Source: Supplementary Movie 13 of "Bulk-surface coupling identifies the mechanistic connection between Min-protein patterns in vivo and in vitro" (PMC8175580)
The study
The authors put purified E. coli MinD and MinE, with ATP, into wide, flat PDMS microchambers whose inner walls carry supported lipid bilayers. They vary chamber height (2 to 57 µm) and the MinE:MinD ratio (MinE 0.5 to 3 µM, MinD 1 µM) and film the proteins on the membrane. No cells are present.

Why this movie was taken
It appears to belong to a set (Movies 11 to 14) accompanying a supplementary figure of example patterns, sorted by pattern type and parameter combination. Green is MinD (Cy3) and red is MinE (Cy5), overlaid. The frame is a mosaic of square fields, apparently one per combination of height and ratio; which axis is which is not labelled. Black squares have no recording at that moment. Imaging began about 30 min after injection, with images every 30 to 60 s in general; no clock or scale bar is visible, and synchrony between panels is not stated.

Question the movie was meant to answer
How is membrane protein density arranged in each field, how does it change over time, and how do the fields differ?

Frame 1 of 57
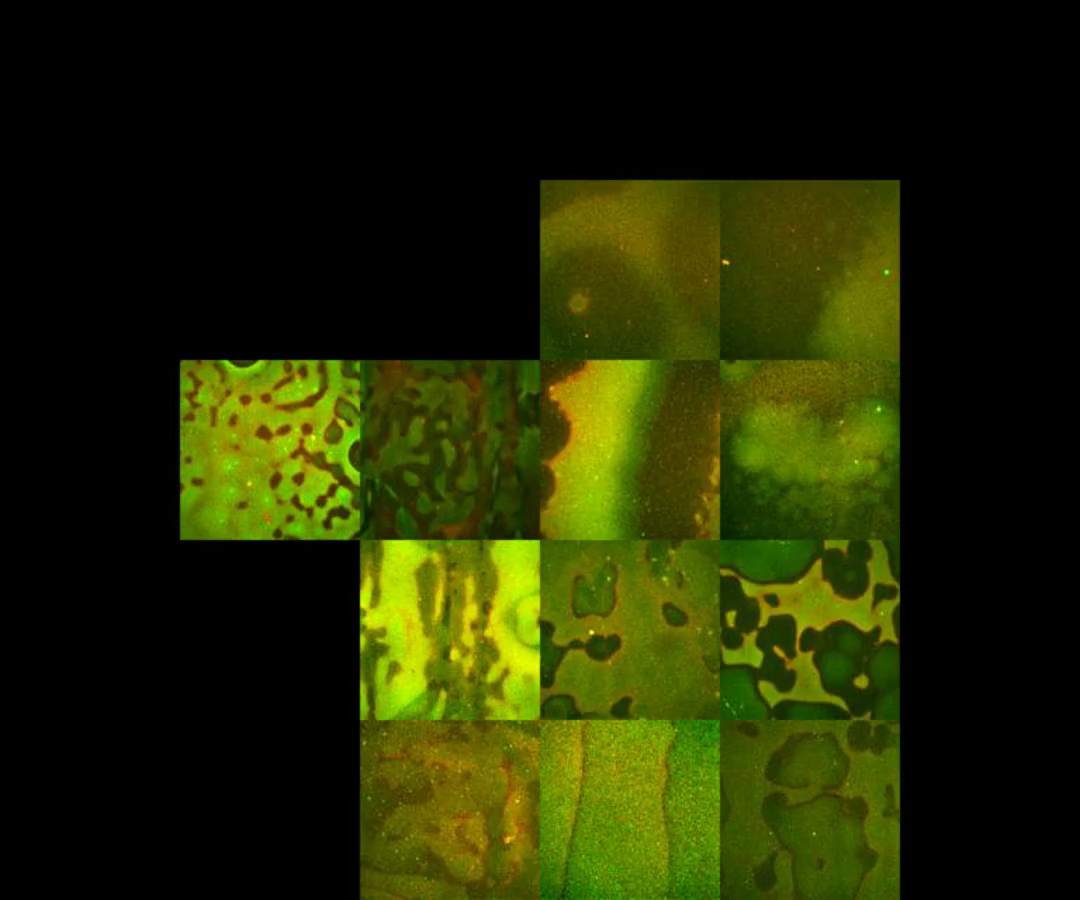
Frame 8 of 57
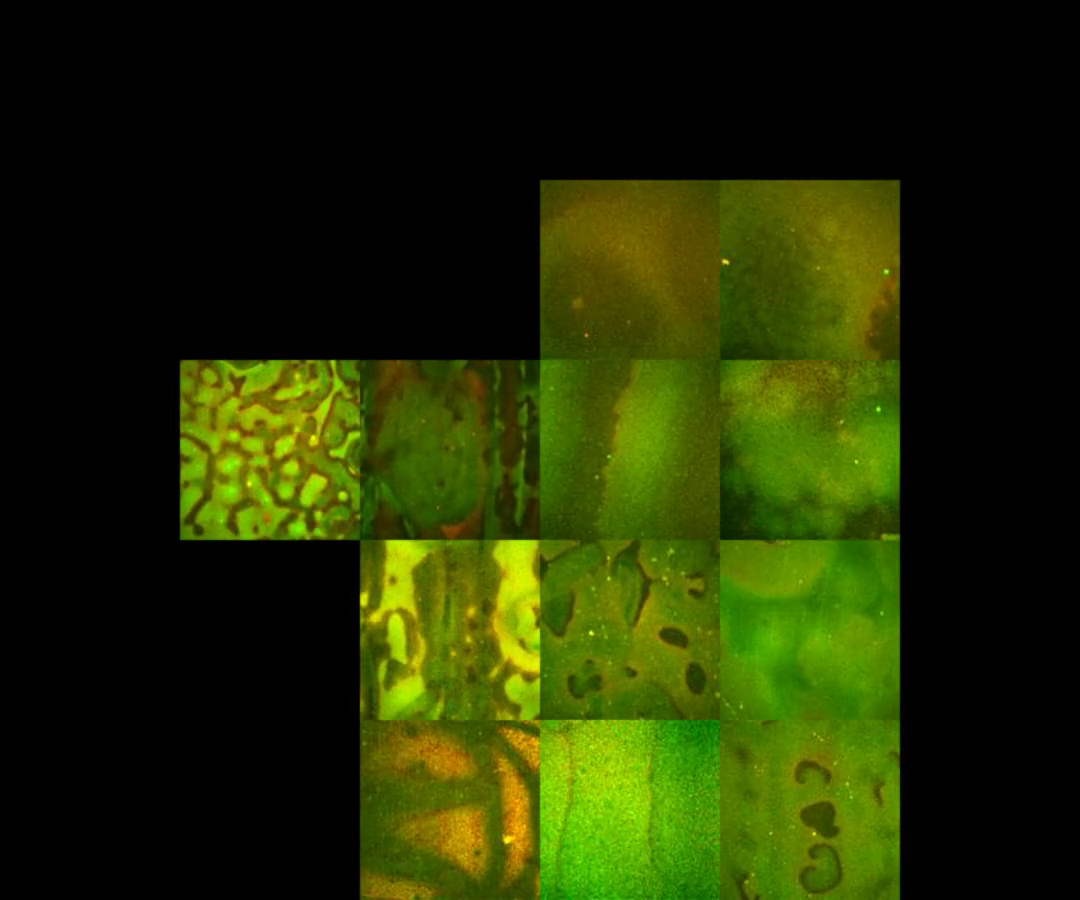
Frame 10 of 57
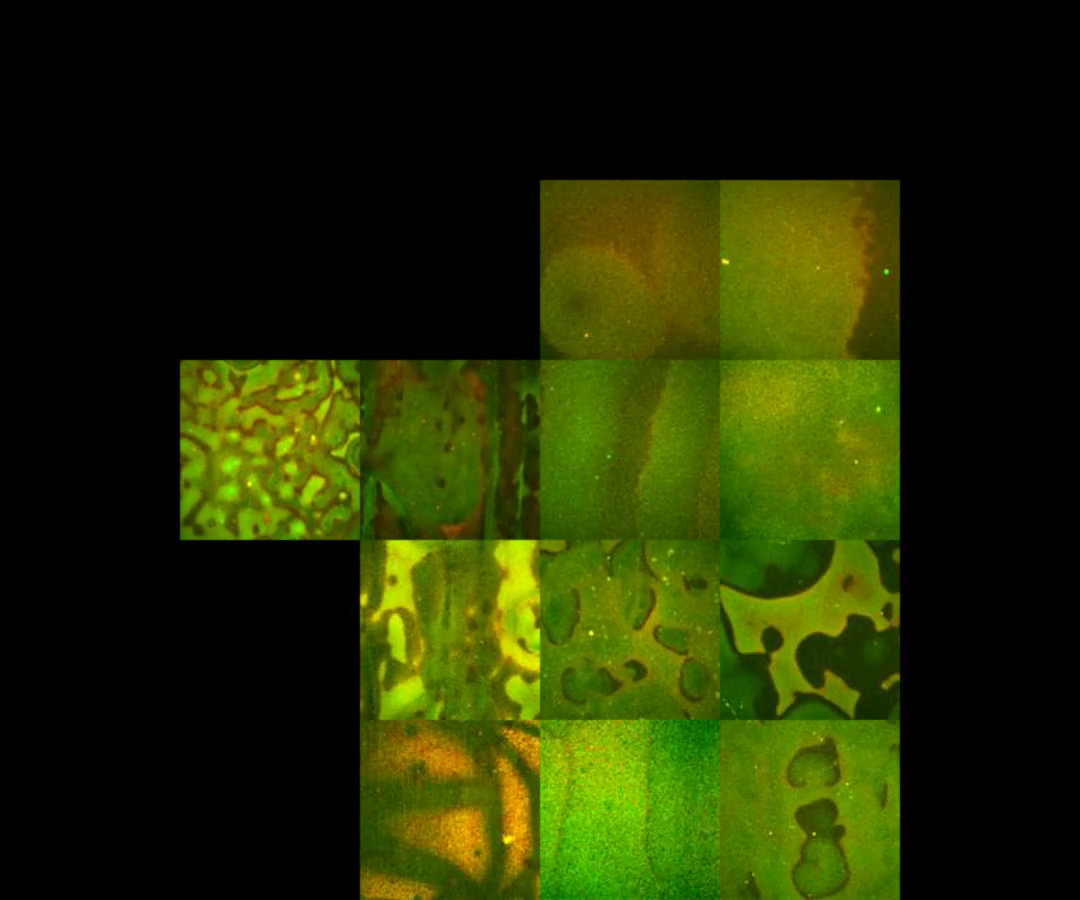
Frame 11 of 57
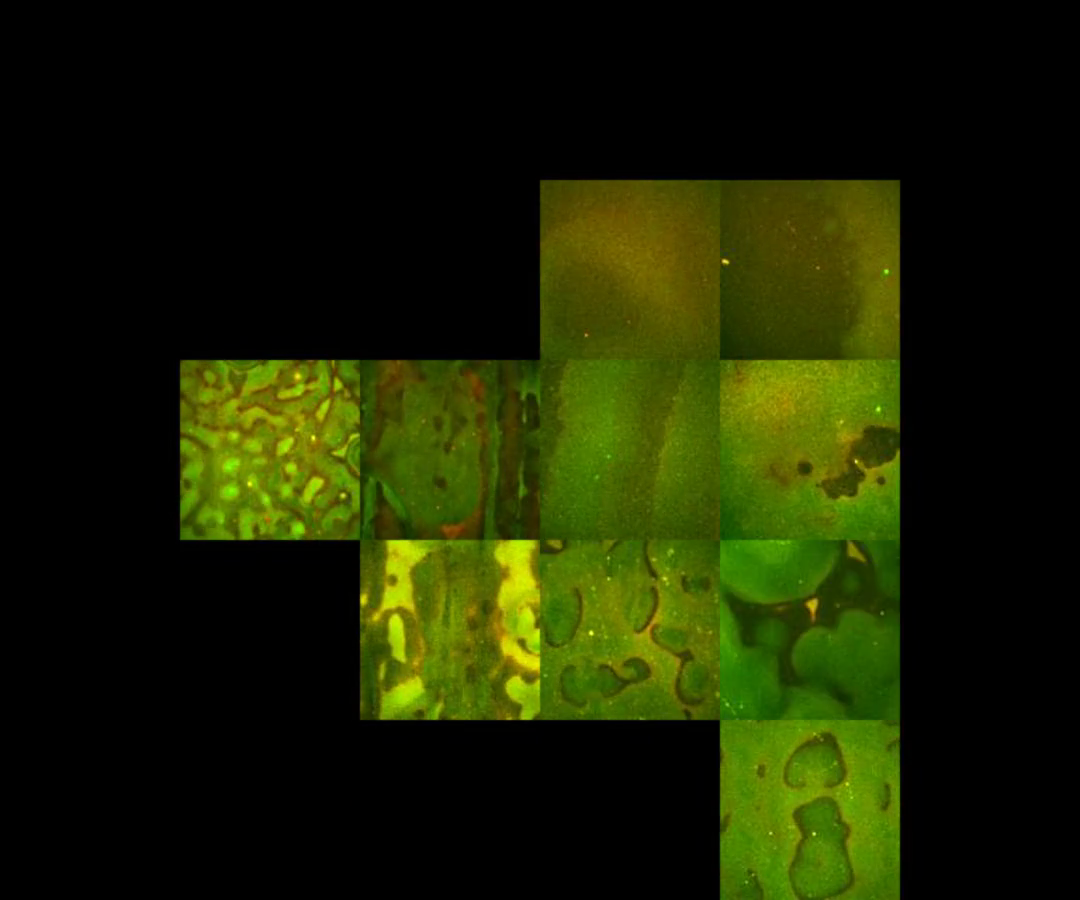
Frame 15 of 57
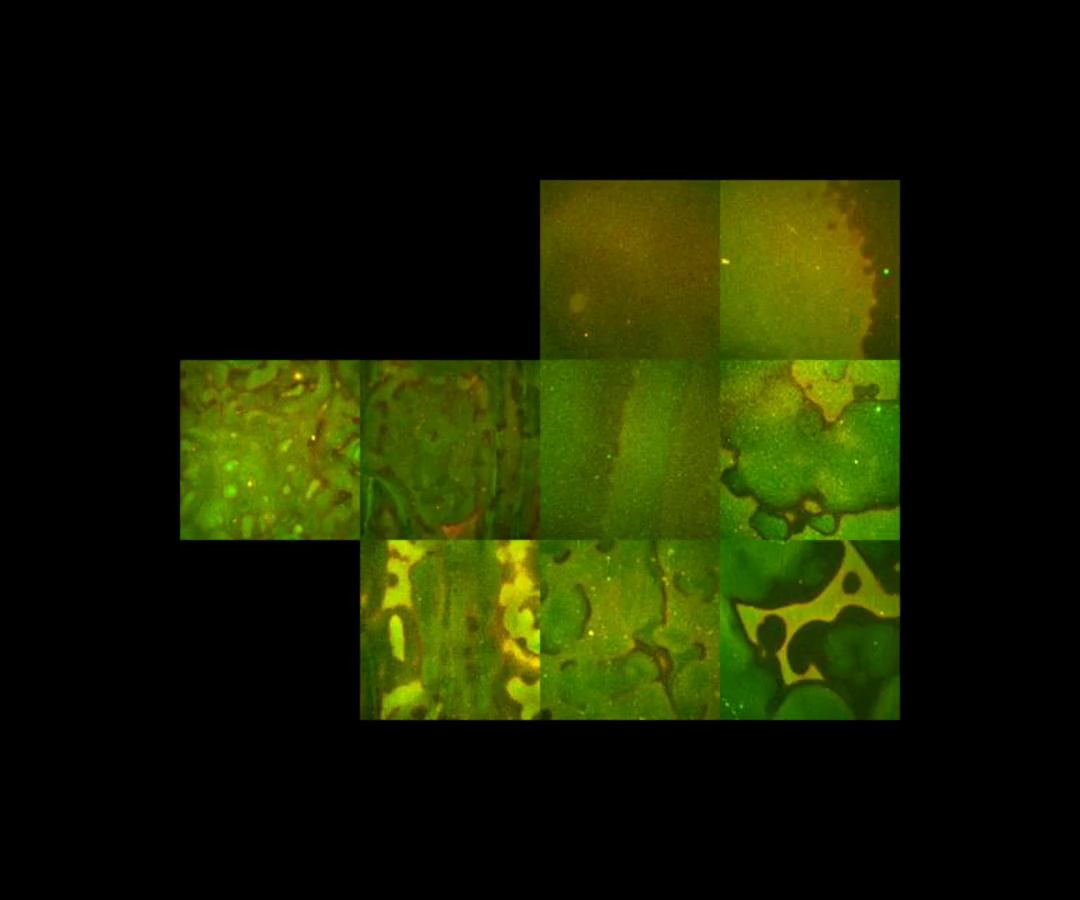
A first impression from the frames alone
Cycle time lengthens in order along one mosaic axis, and mobility falls along the other. Seen: early cycle times rise down the last column, from under two frames by the undersampled reading (directional wave) to about 3 (cloud field), 4.6 (oscillating field) and roughly a dozen frames (crescent rings). Within a row, patterns become less mobile away from that column: oscillation, then fronts or bands, then slow patches or labyrinth. Inference: both control parameters may tune one underlying tempo smoothly, so the named pattern types could be points on a continuum. The notes treated the fields separately and did not use this order.

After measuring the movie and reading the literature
Cycle order is real in frames, not minutes
In one column of a mosaic of Min-protein recordings, cycles take more movie frames as the share of MinE falls, but the authors' own periods in minutes do not follow that smooth order, and their paper already plots them.

Two tests this claim needs could not be run: converting Movie 13 frames to minutes, because the fields carry no clock, and replicates, because each condition appears once.

The mosaic is ordered by parameter. Supplementary Fig. 9C shows columns of chamber height and rows of MinE:MinD ratio, so the last column is 25 um at ratios 2, 1, 0.75 and 0.5. The paper places all 12 fields in one class, large scale oscillations, so differences among them are not differences between its named types.

In frames, the order is real in that column (4 of 4 fields): 2.5 (or its alias 1.7, favoured by wave direction), 3.3, 4.6 and about 11, the last resting on one cycle. It is complete in only 1 of 3 columns; at 15 um the values are 3.5, 5.5, 10.75 and 8.5, and at 8 um 13, 17 and 9.5. Patterns become less mobile toward thinner chambers clearly in 2 of 4 rows.

In minutes the order does not hold. The authors' periods for the same column, read by eye, are about 6, 7, 6 and 11, and at 15 um about 4, 13, 18 and 7. Unequal frame intervals would reconcile frames and minutes, but that is inference. Age is a second possible confound: 3 of 5 assessable Movie 13 fields slow while filmed and 2 do not. In clocked Movie 1, 15 um slows from 3.3 to 9.6 min and 6 um from 4.2 to 7.0, while 57 um barely changes. The cause is untested.

No other movie repeats a strict order. Movie 12 has a similar tendency at 6 um (4.1, 4.6, 14.5, 13.0 frames); Movie 11 at 57 um gives 4.5, 8.0 and 2.6 for ratios 3, 2 and 1. One condition can yield several types (Fig. 3), which argues against a single tempo axis.

The dependence on both parameters is already plotted in the source. One residue: the supplement says oscillation period increases with height, while its plot falls with height at ratios 1 and 0.75 and rises or stays mixed at 2 and 0.5. A wording slip is likelier than new biology (inference).

Verdict: the observation holds partly, in frame units; the continuum reading is not supported; the measurement is in the source paper. The Source Data file and per-field intervals would settle the rest.

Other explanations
A. E:D and height tune one tempo smoothly, pattern types lie on a continuum (about 0.07). For: frame order in 1 of 3 columns, mobility order in 2 of 4 rows, first three fields of the 15 um column. Against: Fig. 10B is non-monotone in E:D at 15 um (about 4, 13, 18, 7 min) and 25 um; all 12 fields are one class; one condition can give several types (Fig. 3), which the paper assigns to distinct transport modes. Not settled by this movie, as no field is followed across a parameter change.

B. A real E:D effect that is not smooth, with slower cycles at low E:D in some heights (about 0.2). For: 25 um at 0.5 is slow in frames and minutes; Movie 12 at 6 um. Against: about one cycle in one recording; at 15 and 8 um the 0.5 field is plotted as fast.

C. Chamber age alone sets tempo (about 0.03). For: slow-down in 3 of 5 fields of Movie 13 and 2 of 5 panels of Movie 1. Against: 25 um E:D 2 and 57 um 1:1 barely change, and fields differ from frame 1. Possibly a contributor.

D. Aliasing creates the order: rejected. The top field is shortest at either 1.66 or 2.52 frames, and the other fields show intermediate stages.

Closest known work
Nearest, opened: PMC8175580, the source. Same fields, with period plotted against both parameters. What is left as new: only the mismatch between one sentence and part of its plot, and the unquantified slow-down in some recordings.
- PMC5217063 (opened at matching passages): Min patterns in confined chambers. Same: confinement changes tempo; wave period reduced about 8-fold at high surface-to-volume. Differs: small isolated chambers; no E:D series found in the passages read. Its direction with confinement is opposite to the slowing seen here at E:D 1 and 0.75, in a different geometry.
- PMC5473585 (opened at matching passages): wavelength and velocity against MinE concentration (0.5-5 uM, 1 uM MinD) on open membranes. Same: MinE titration changes the waves. Differs: no height series, velocity rather than period.
- PMC9883515 (abstract only): E:D ratio sets wave direction under flow. Differs: direction, not tempo.

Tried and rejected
- A clock for Movie 13 by matching it to Movie 1: frame-wise correlation reached 0.90 for the 15 um 1:1 field, but best matches jumped between cycles and fixed specks did not match (0.08; positive control 0.58). Rejected as the same recording.
- Repeated or spliced frames: no near-identical consecutive frames in any field.
- Checks returned no output and are not used. A check stopped part-way; its Movie 11 values are used, Movies 12 and 13 were redone in a check.
- 6 and 8 um periods in Movie 13 (9.5-23 frames by method) are not relied on: brightness drift and few cycles.
- Clocked Movie 1 (1:1) against height is not strictly ordered: early 12.6, 4.2, 3.3, 3.6, 2.6 min and late 15.6, 7.0, 9.6, 5.0, 2.8 min at 2, 6, 15, 25, 57 um.
- Fig. 10B values are by eye, about +/-2 min.

